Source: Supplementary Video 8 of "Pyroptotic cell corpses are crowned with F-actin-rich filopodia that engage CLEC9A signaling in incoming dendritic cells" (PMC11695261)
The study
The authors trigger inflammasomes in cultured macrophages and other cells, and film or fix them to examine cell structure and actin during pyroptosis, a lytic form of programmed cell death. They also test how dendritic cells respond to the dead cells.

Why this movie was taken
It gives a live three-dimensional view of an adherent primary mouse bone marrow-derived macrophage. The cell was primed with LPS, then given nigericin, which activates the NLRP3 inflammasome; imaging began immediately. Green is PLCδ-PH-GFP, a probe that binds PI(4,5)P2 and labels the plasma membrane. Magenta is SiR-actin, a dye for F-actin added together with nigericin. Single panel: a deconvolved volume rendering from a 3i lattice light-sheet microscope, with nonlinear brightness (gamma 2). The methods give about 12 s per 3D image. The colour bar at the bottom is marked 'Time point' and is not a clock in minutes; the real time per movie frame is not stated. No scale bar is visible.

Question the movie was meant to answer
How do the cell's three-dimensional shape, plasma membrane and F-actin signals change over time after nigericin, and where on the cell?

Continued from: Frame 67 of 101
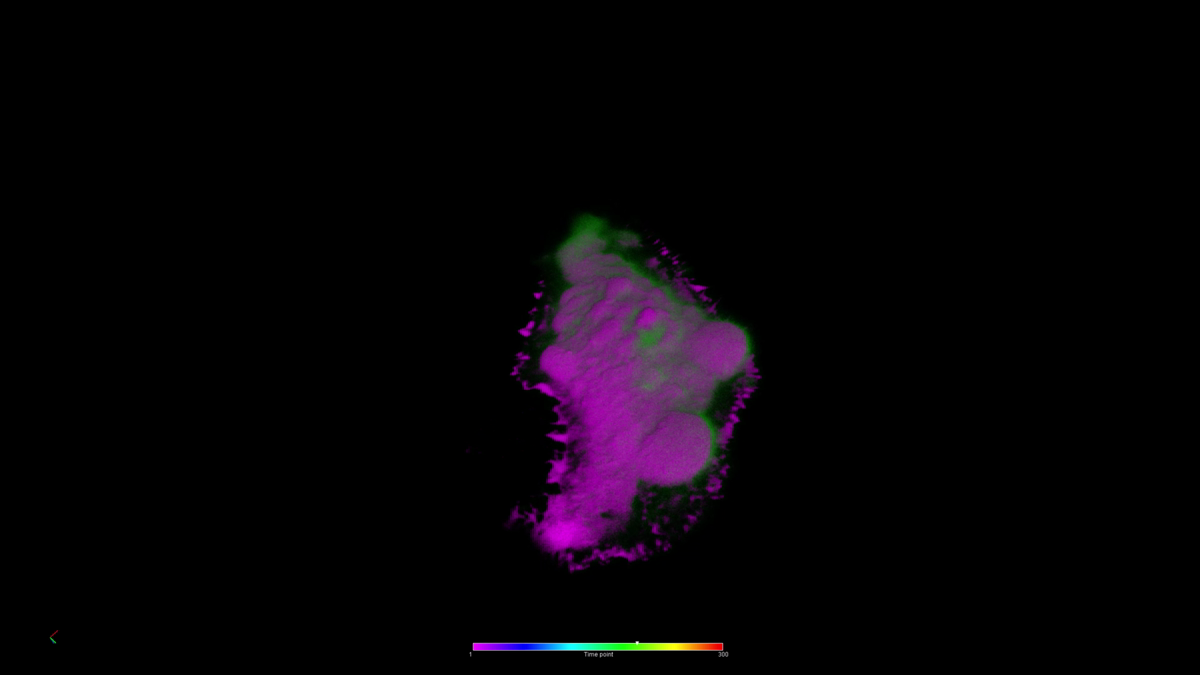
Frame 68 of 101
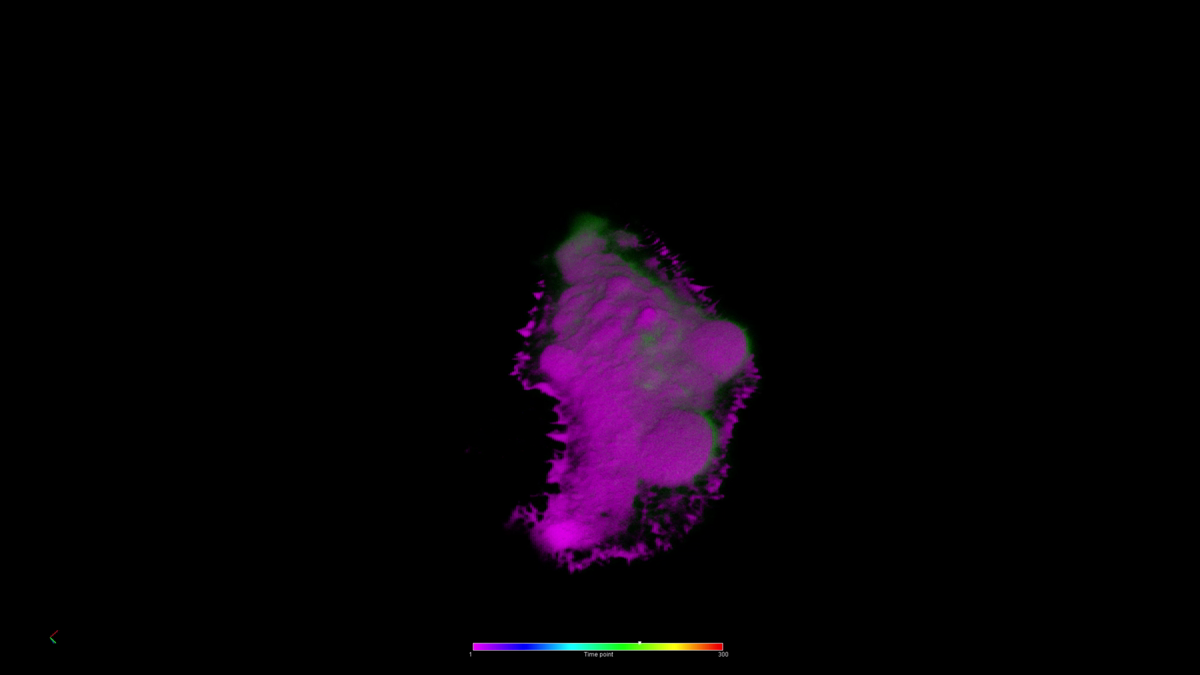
The macrophage's nucleus is now nearly drained: the PLCδ-PH-GFP patch beneath the SiR-positive spot shrinks to a faint remnant, and the extreme upper tip dims a little more. If each movie frame skips about three time points, as the colour bar suggests, this step lasts roughly half a minute, plausible for a probe of this size crossing nuclear pores and then the leaky plasma membrane.

All three bulges keep their size and the two convex-side ones retain thin PH-GFP rims, so swelling has stalled without visible collapse. Some probe probably remains bound to PI(4,5)P2 there.

In the thin lower convex lobe, SiR-positive puncta multiply and begin to join into a mesh, while the filopodia-like rods stay in place. This probably reveals F-actin left on ventral membrane as dye reaches it; new assembly is less likely in a cell losing its contents.

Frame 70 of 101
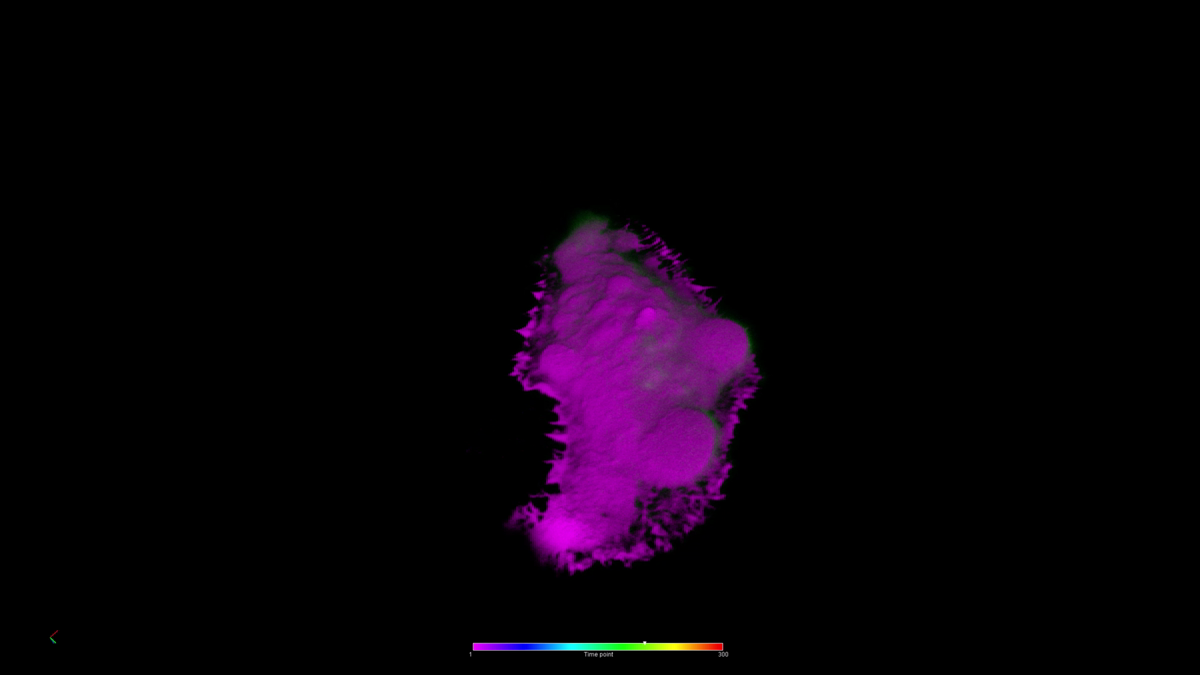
The macrophage is now giving up even its membrane-associated probe: the PLCδ-PH-GFP rims on the two convex-side bulges thin and dim, along with the upper tip. In other cells this PH domain exchanges with the cytosol within seconds, so once the soluble pool leaks out, bound probe should follow. Rim loss therefore need not mean PI(4,5)P2 is being destroyed, though hydrolysis could contribute, and rising SiR signal may hide some GFP. The nucleus holds only faint, uneven patches, so its emptying is slowing towards completion.

The bulges remain rounded and nearly unchanged in size, while the concave-side one blends into the body as their signals even out. The cell is behaving like a leaky but still shaped shell, without visible collapse.

In the thin lower convex lobe, the SiR-positive mesh fills in further while the edge rods stay fixed. This supports dye progressively labelling F-actin left on the substrate, although the mesh alone does not exclude local rearrangement.

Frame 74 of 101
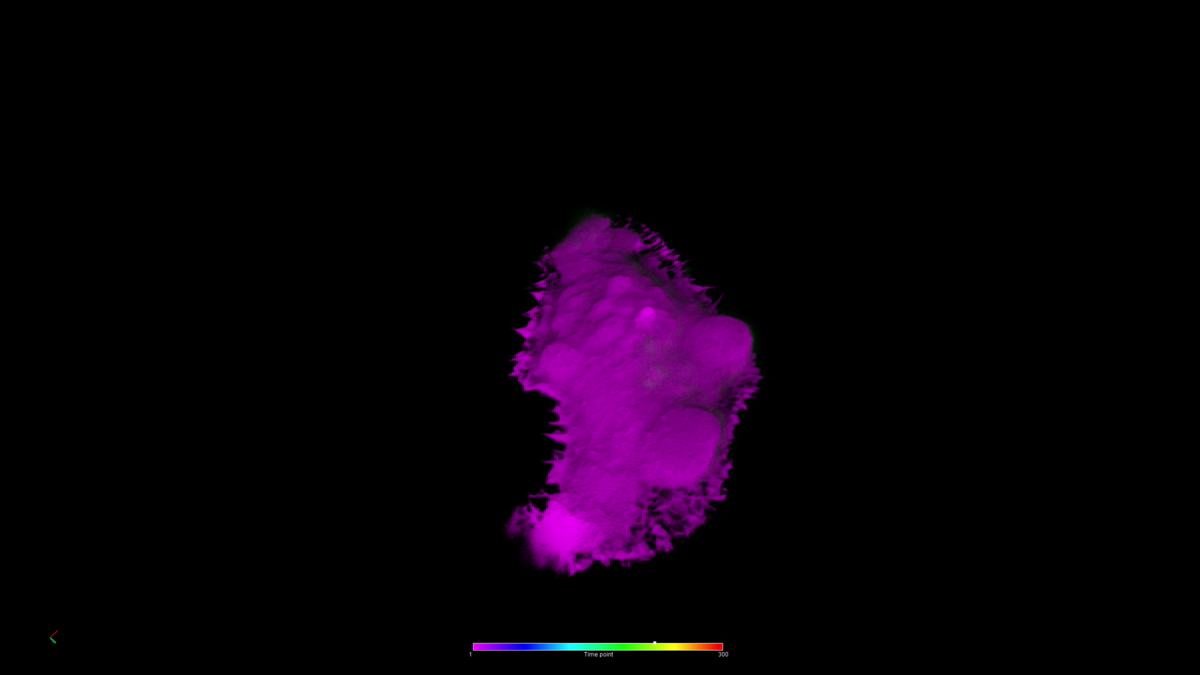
The macrophage has passed its main leak and is now a permeabilised shell that changes slowly, over about 2.4 minutes if the 12 s interval holds. The PLCδ-PH-GFP rims on the convex-side bulges fade almost completely and the upper tip follows. The nucleus keeps only faint, uneven patches, a small fraction that is probably trapped or bound.

The lower convex bulge edges slightly outward, and both convex-side bulges become less round, with flattened sides. A freely pressurised membrane should stay round, so the bulges may be slack, or swelling slowly again while pressed against membrane still held to the substrate; the shapes alone do not decide.

The edge rods and the lower-lobe mesh keep their positions but still brighten, by up to about a half, so dye is still reaching F-actin left on the substrate. The body's SiR-actin signal is already close to its plateau.

The strongest gain is at the lower concave-side corner, where a diffuse SiR-actin mass brightens and spreads. This could be dye binding a thick F-actin remnant or a raised bleb or debris there; its blurred edge does not establish new actin assembly.

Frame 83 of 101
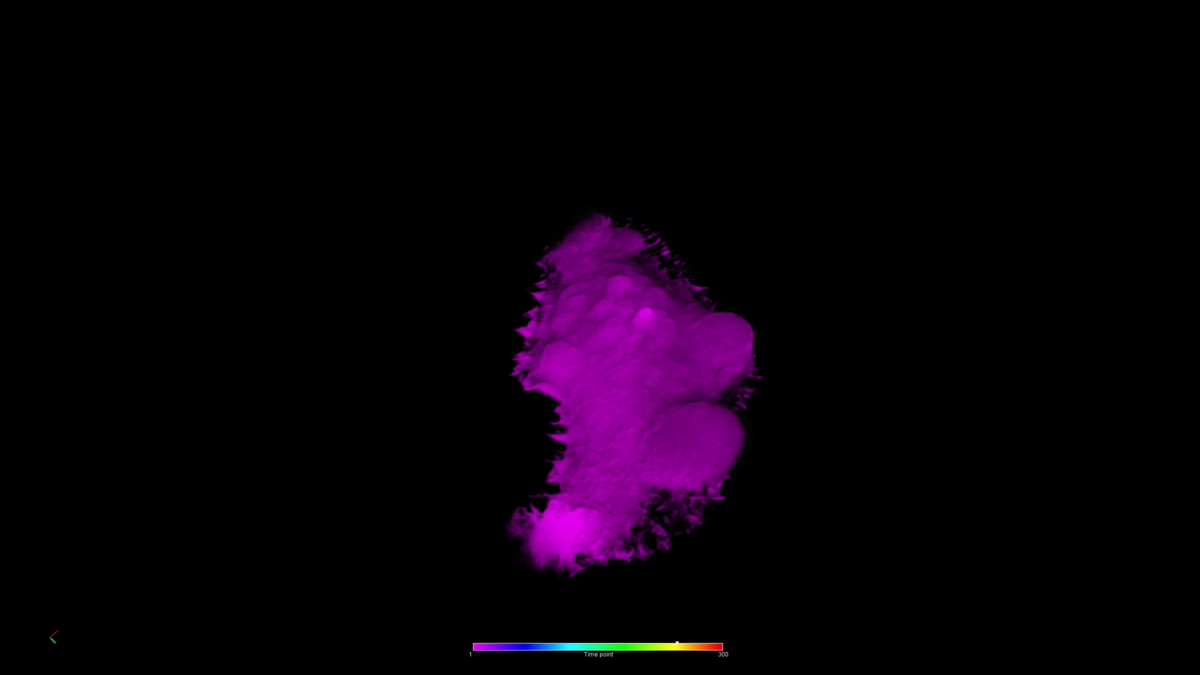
The macrophage's lower convex bulge enlarges again after its stall, over about 5.4 minutes if the 12 s interval holds. It first pushes toward the upper bulge, then outward past the rod-lined old edge, and its flattened side rounds up, leaving it roughly a third wider. Renewed water entry would explain this if the membrane is not torn wide open, with trapped organelles or large complexes as possible osmotic drivers. Soluble proteins of 5–200 kDa leave pyroptotic macrophage-like cells without size selection (PMC10611922), so retained protein is an uncertain driver; loosening of the bulge from cortex and substrate could also let it spread. The upper bulge changes little, so the local cortex or membrane supply probably matters. SiR-actin signal dims by about a tenth in both bulges, although only one grows, so dilution by swelling cannot be the main reason.

In the lower lobe, the SiR-positive mesh opens into gaps and some convex-edge rods are lost from view, whereas concave-side rods stay fixed. This suggests partial F-actin disassembly or detachment there, although bleaching or cover by the bulge could contribute. The nuclear PLCδ-PH-GFP remnant is almost gone.

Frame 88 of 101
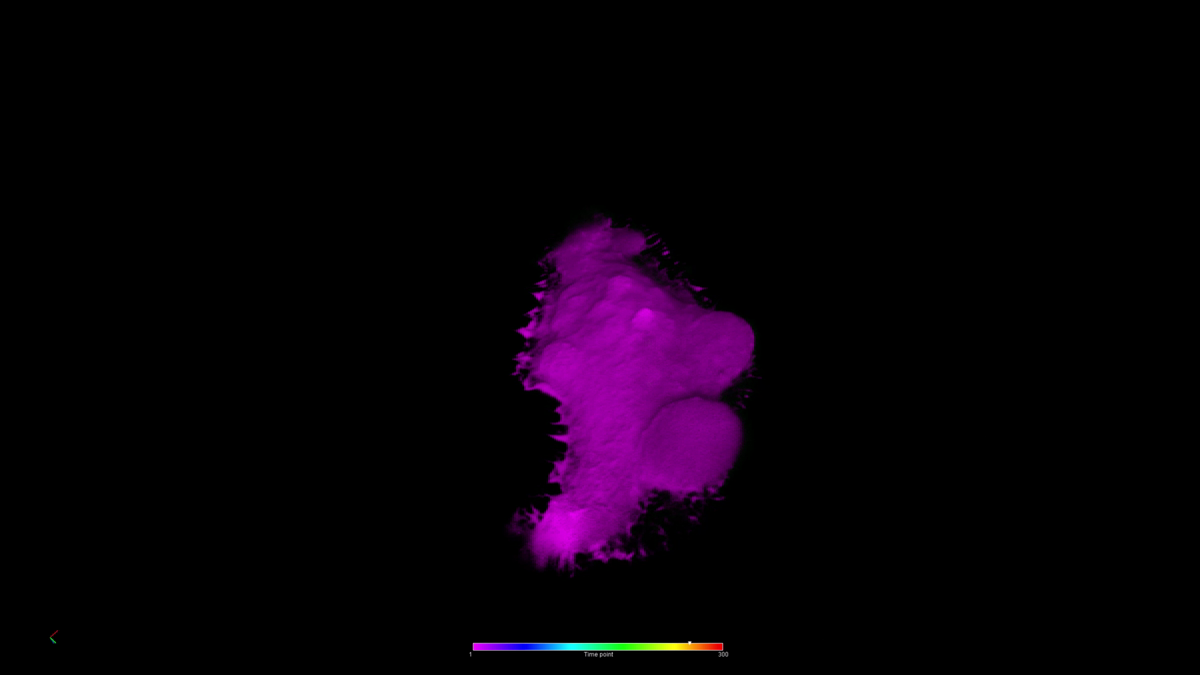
The macrophage's remains now lose F-actin fastest in the lower lobe and between the two bulges, over about 3 minutes if the 12 s interval holds. In the lower lobe, the SiR-positive mesh breaks into sparse fragments, and rods fade between the bulges. Structures that began equally bright lose about 40–70% of their signal in these places, but only about 20–30% along the concave side and the upper convex edge, where the brightest rods stay in place. Uniform bleaching, even with gamma 2, should not separate structures of equal brightness, and cover by the bulge cannot explain the far lower lobe. Filament disassembly or detachment, without ATP to rebuild, is therefore likelier there, while bleaching may account for much of the slower fading elsewhere.

The lower convex bulge stops advancing outward, and its outer edge even recedes slightly as it rounds up and presses toward the upper bulge. This suggests a membrane still under some tension and loosening from the substrate, rather than much further swelling. A small protrusion near the upper tip also becomes more distinct.

The SiR-positive mass at the lower concave-side corner shrinks and dims, exposing fibres beneath, so at least part of it was raised or loosely held material.

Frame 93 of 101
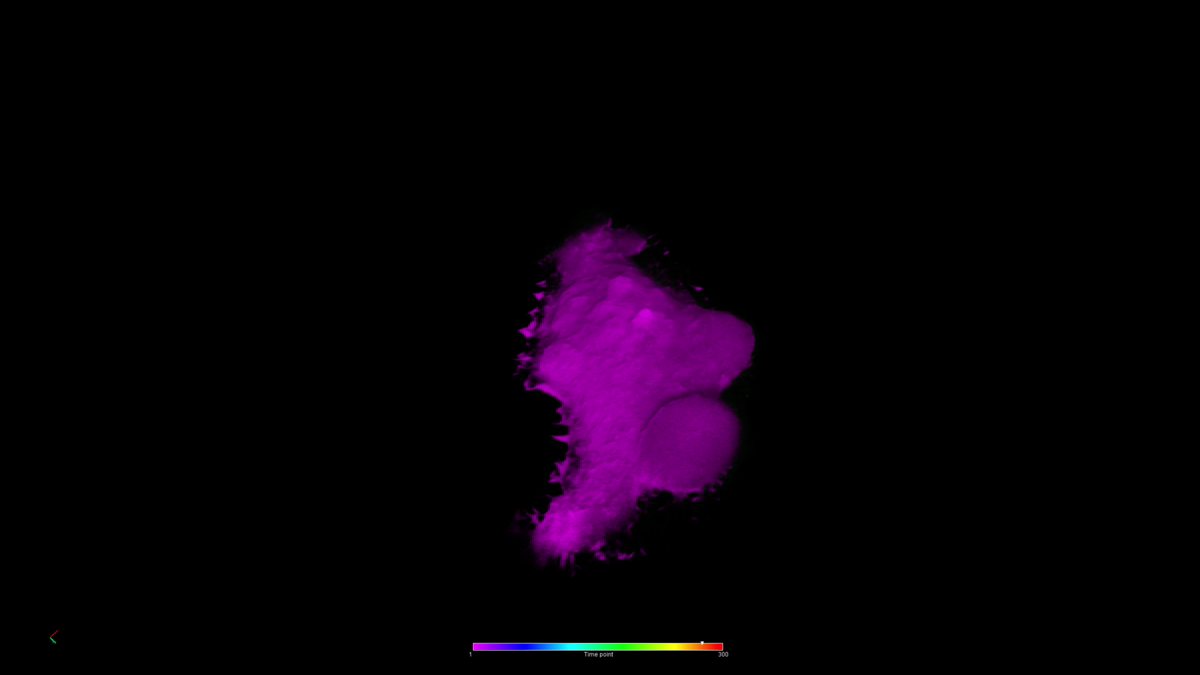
The macrophage's remains keep losing substrate-level F-actin, over about 3 minutes if the 12 s interval holds. The SiR-positive mesh of the lower convex lobe shrinks to a few fragments, and rods beyond the upper bulge almost disappear. Finer rods along the concave flank, already fading more slowly, now thin visibly too, so the loss involves the whole margin. The brightest ones stay in place though they also dim, probably as better bundled or anchored F-actin, though bleaching combined with gamma 2 would also spare the brightest structures longest.

The lower convex bulge dims and recedes slightly at its outer edge but stays smooth and round, so its membrane still holds without clear further swelling. The upper bulge instead becomes more angular and blends into the body, suggesting lower tension there. Neither visibly bursts, and the body keeps its shape, perhaps supported by residual cytoskeleton despite the leak.

The lower concave-side SiR mass dims further, exposing more fibres, consistent with loosely held material dispersing or settling.

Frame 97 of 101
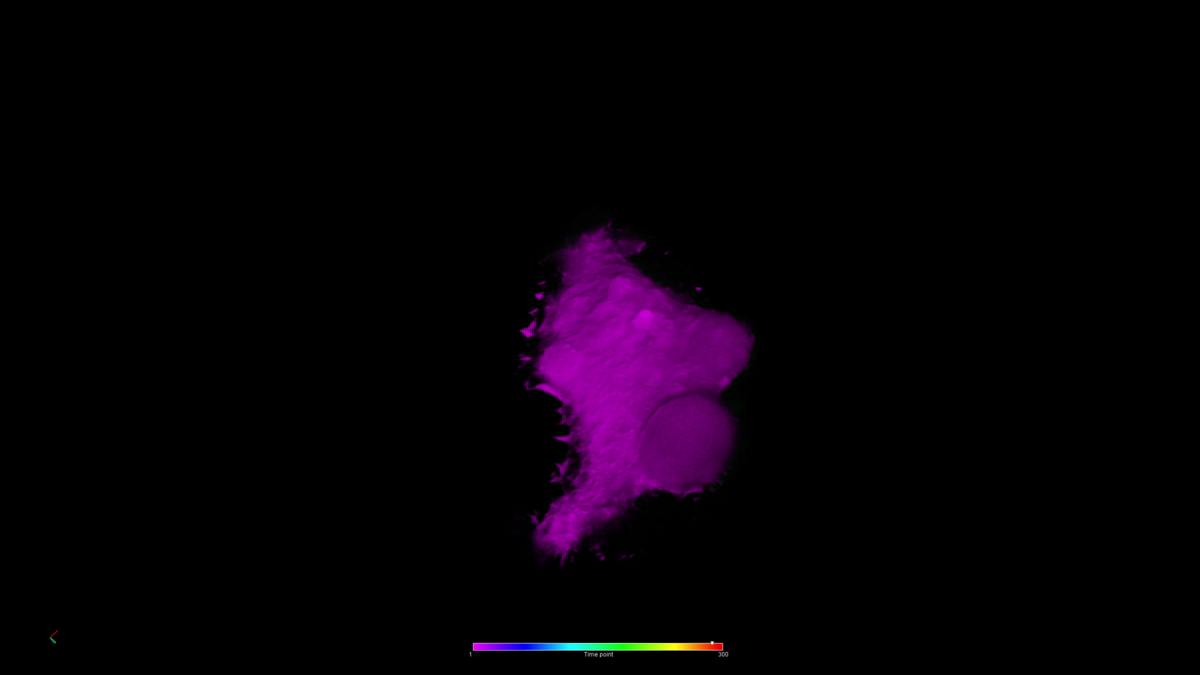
The macrophage's remains continue to lose their thin, substrate-level actin while the thick body persists, over about 2.4 minutes if the 12 s interval holds. The last SiR-positive fragments of the lower convex lobe fade to a few specks, and the lower stalk narrows from that same side as its mass dims to a fibrous core. Many concave-side rods thin or dim without moving, which fits filament loss in place better than retraction, although bleaching with gamma 2 could produce much of this.

The lower convex bulge recedes slightly farther at its outer edge and dims there, yet stays smooth and round. Its membrane is probably still closed enough to hold shape without further swelling, though edge fading may exaggerate the recession. The upper bulge continues to lose its curve and becomes pointed, as expected for a slack membrane draped over residual cytoskeleton.

Neither bulge visibly bursts and the body does not collapse, so loss of contents here remains separable from loss of form.

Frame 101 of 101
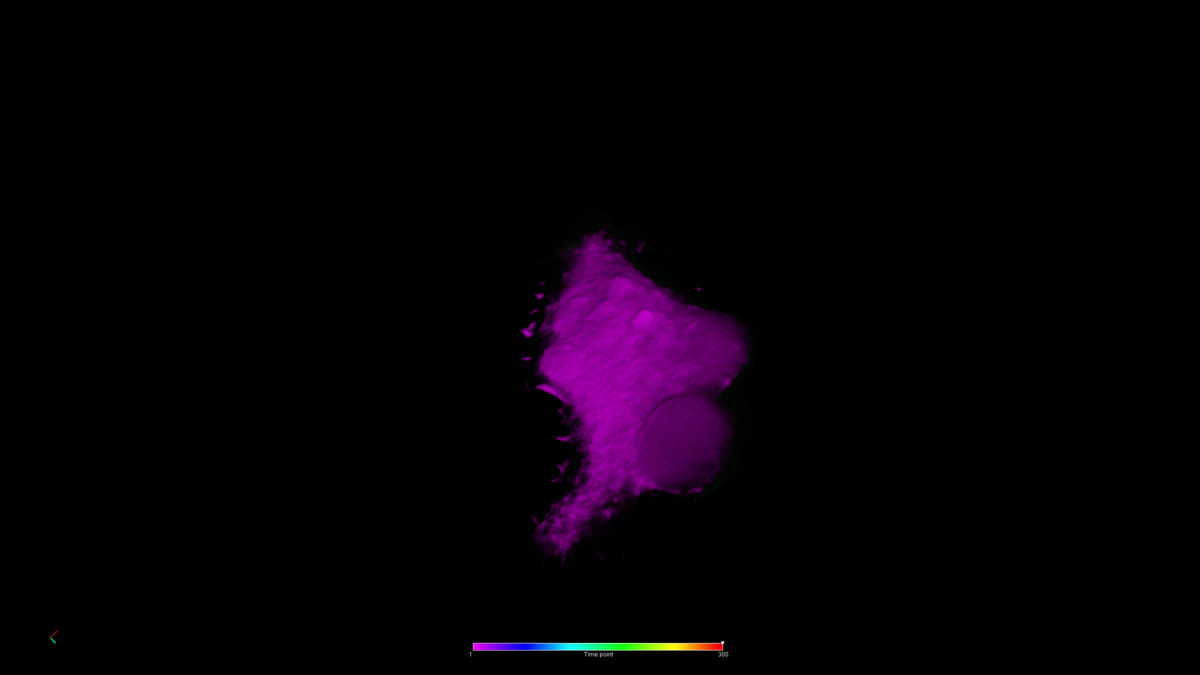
The macrophage's remains end as a permeabilised but still shaped body whose thin, actin-rich extensions keep dwindling, over about 2.4 minutes if the 12 s interval holds. The lower stalk's SiR-positive mass thins and opens into separate strands, the upper tip narrows and the last lower-lobe specks nearly vanish. The surviving concave-side rods shrink where they stand, again fitting filament loss without retraction, though bleaching with gamma 2 remains an alternative.

Both convex-side bulges dim and recede at their outer edges. The upper one loses its point and becomes blunter, so my slack, draped-membrane reading is weakened; fading at the edge could reshape its apparent outline. The lower one keeps a smooth curve with slight flattening, and neither visibly bursts.

In this cell, ruffling stopped first, a fringe of filopodia-like spikes formed at the margin next, then local ballooning and leakage followed, and slow loss of the SiR-labelled spikes and substrate-level F-actin came last. Whether the body retains a true F-actin cortex is unresolved, because diffuse SiR signal could mask it.

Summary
Nigericin drives K+ loss, which in other work activates NLRP3, caspase-1 and gasdermin D pores; none of these is imaged here. Times assume 300 time points at 12 s, about 0.6 min per movie frame.

For roughly 29 min the macrophage stays spread and ruffles, forming cup-like folds. By frame 50 (~29 min) ruffling stops along the whole edge. From frames 51 to 61 (~30–36 min) fine PLCδ-PH-GFP spikes, probably filopodia with some retraction fibres, fringe the margin while the thick body spreads and the thin edge empties. At frames 62–63 (~37 min) rounded bulges swell, probably by water entry where the cortex is weak.

From frame 64 to 70 (~38–41 min) PH-GFP leaves the cytoplasm, then most of the nucleus and bulge rims, while SiR-actin signal spreads. Dye entry through a failed membrane barrier is likelier than sudden actin assembly; it reveals rods where the spikes had formed. One bulge enlarges again by frame 83 (~49 min). From about frame 80 to 101 (~47–60 min) substrate-level F-actin signal fades, leaving a leaky but shaped body.

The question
The movie answers this partly. It answers clearly for shape: a stable ruffling cell (1–39), quiet edges (50–52), a spiky fringe (51–61), local bulges mainly on the convex side (62–67), then a persistent body with dwindling extensions (83–101).

PH-GFP is lost first from the lower, concave side and last from the upper tip, nucleus and bulge rims (64–74), but membrane loss, PI(4,5)P2 hydrolysis and probe leakage cannot be separated. Slow bleaching dims the thin margins throughout.

F-actin is answered in part. SiR-actin is almost absent before permeabilisation, so early actin is unseen. Later, filopodia-like rods and a mesh mark the old margin and fade, fastest in the lower lobe and between the bulges (83–101). Diffuse signal, bleaching and gamma 2 leave the cortex unresolved. This is one cell without an untreated control.

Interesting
1. Ruffling stops along the whole edge about 7 min before the bulges, and spikes replace it (frames 50–62). In other pyroptotic macrophages movement stops as gasdermin D pores open, minutes before proteins leak (PMC5682879), and other films of this study show filopodia sprouting in the same window. I am fairly sure of the order, less sure that every spike is a filopodium, and unsure of the cause: Ca2+ entry, PI(4,5)P2 change or altered actin signalling. Test with ATP and Ca2+ sensors, LifeAct, a membrane marker independent of PI(4,5)P2, and gasdermin D-deficient cells.

2. The lower convex bulge widens by about a third after most PH-GFP has gone (74–83), while its neighbour barely changes. Trapped large contents may draw in water, or the bulge may loosen from cortex and substrate; soluble proteins up to 200 kDa escape freely elsewhere (PMC10611922). The enlargement is clear, the mechanism a guess. Test with dextrans of graded size, osmotic protectants such as PEG, and NINJ1-deficient cells.

3. Rods at the old edge outlast the leak, and the brightest concave-side rods survive longest (88–101). Structures of equal starting brightness fade faster in the lower lobe and between the bulges than elsewhere, so bleaching alone is unlikely. Filopodial F-actin left on the corpse could be detected by dendritic cells through DNGR-1, a receptor for exposed F-actin (PMC7018937). I am moderately sure of selective persistence, unsure of its function here. Test with LifeAct expressed beforehand, bleaching controls, fascin and paxillin staining, and DNGR-1 binding.

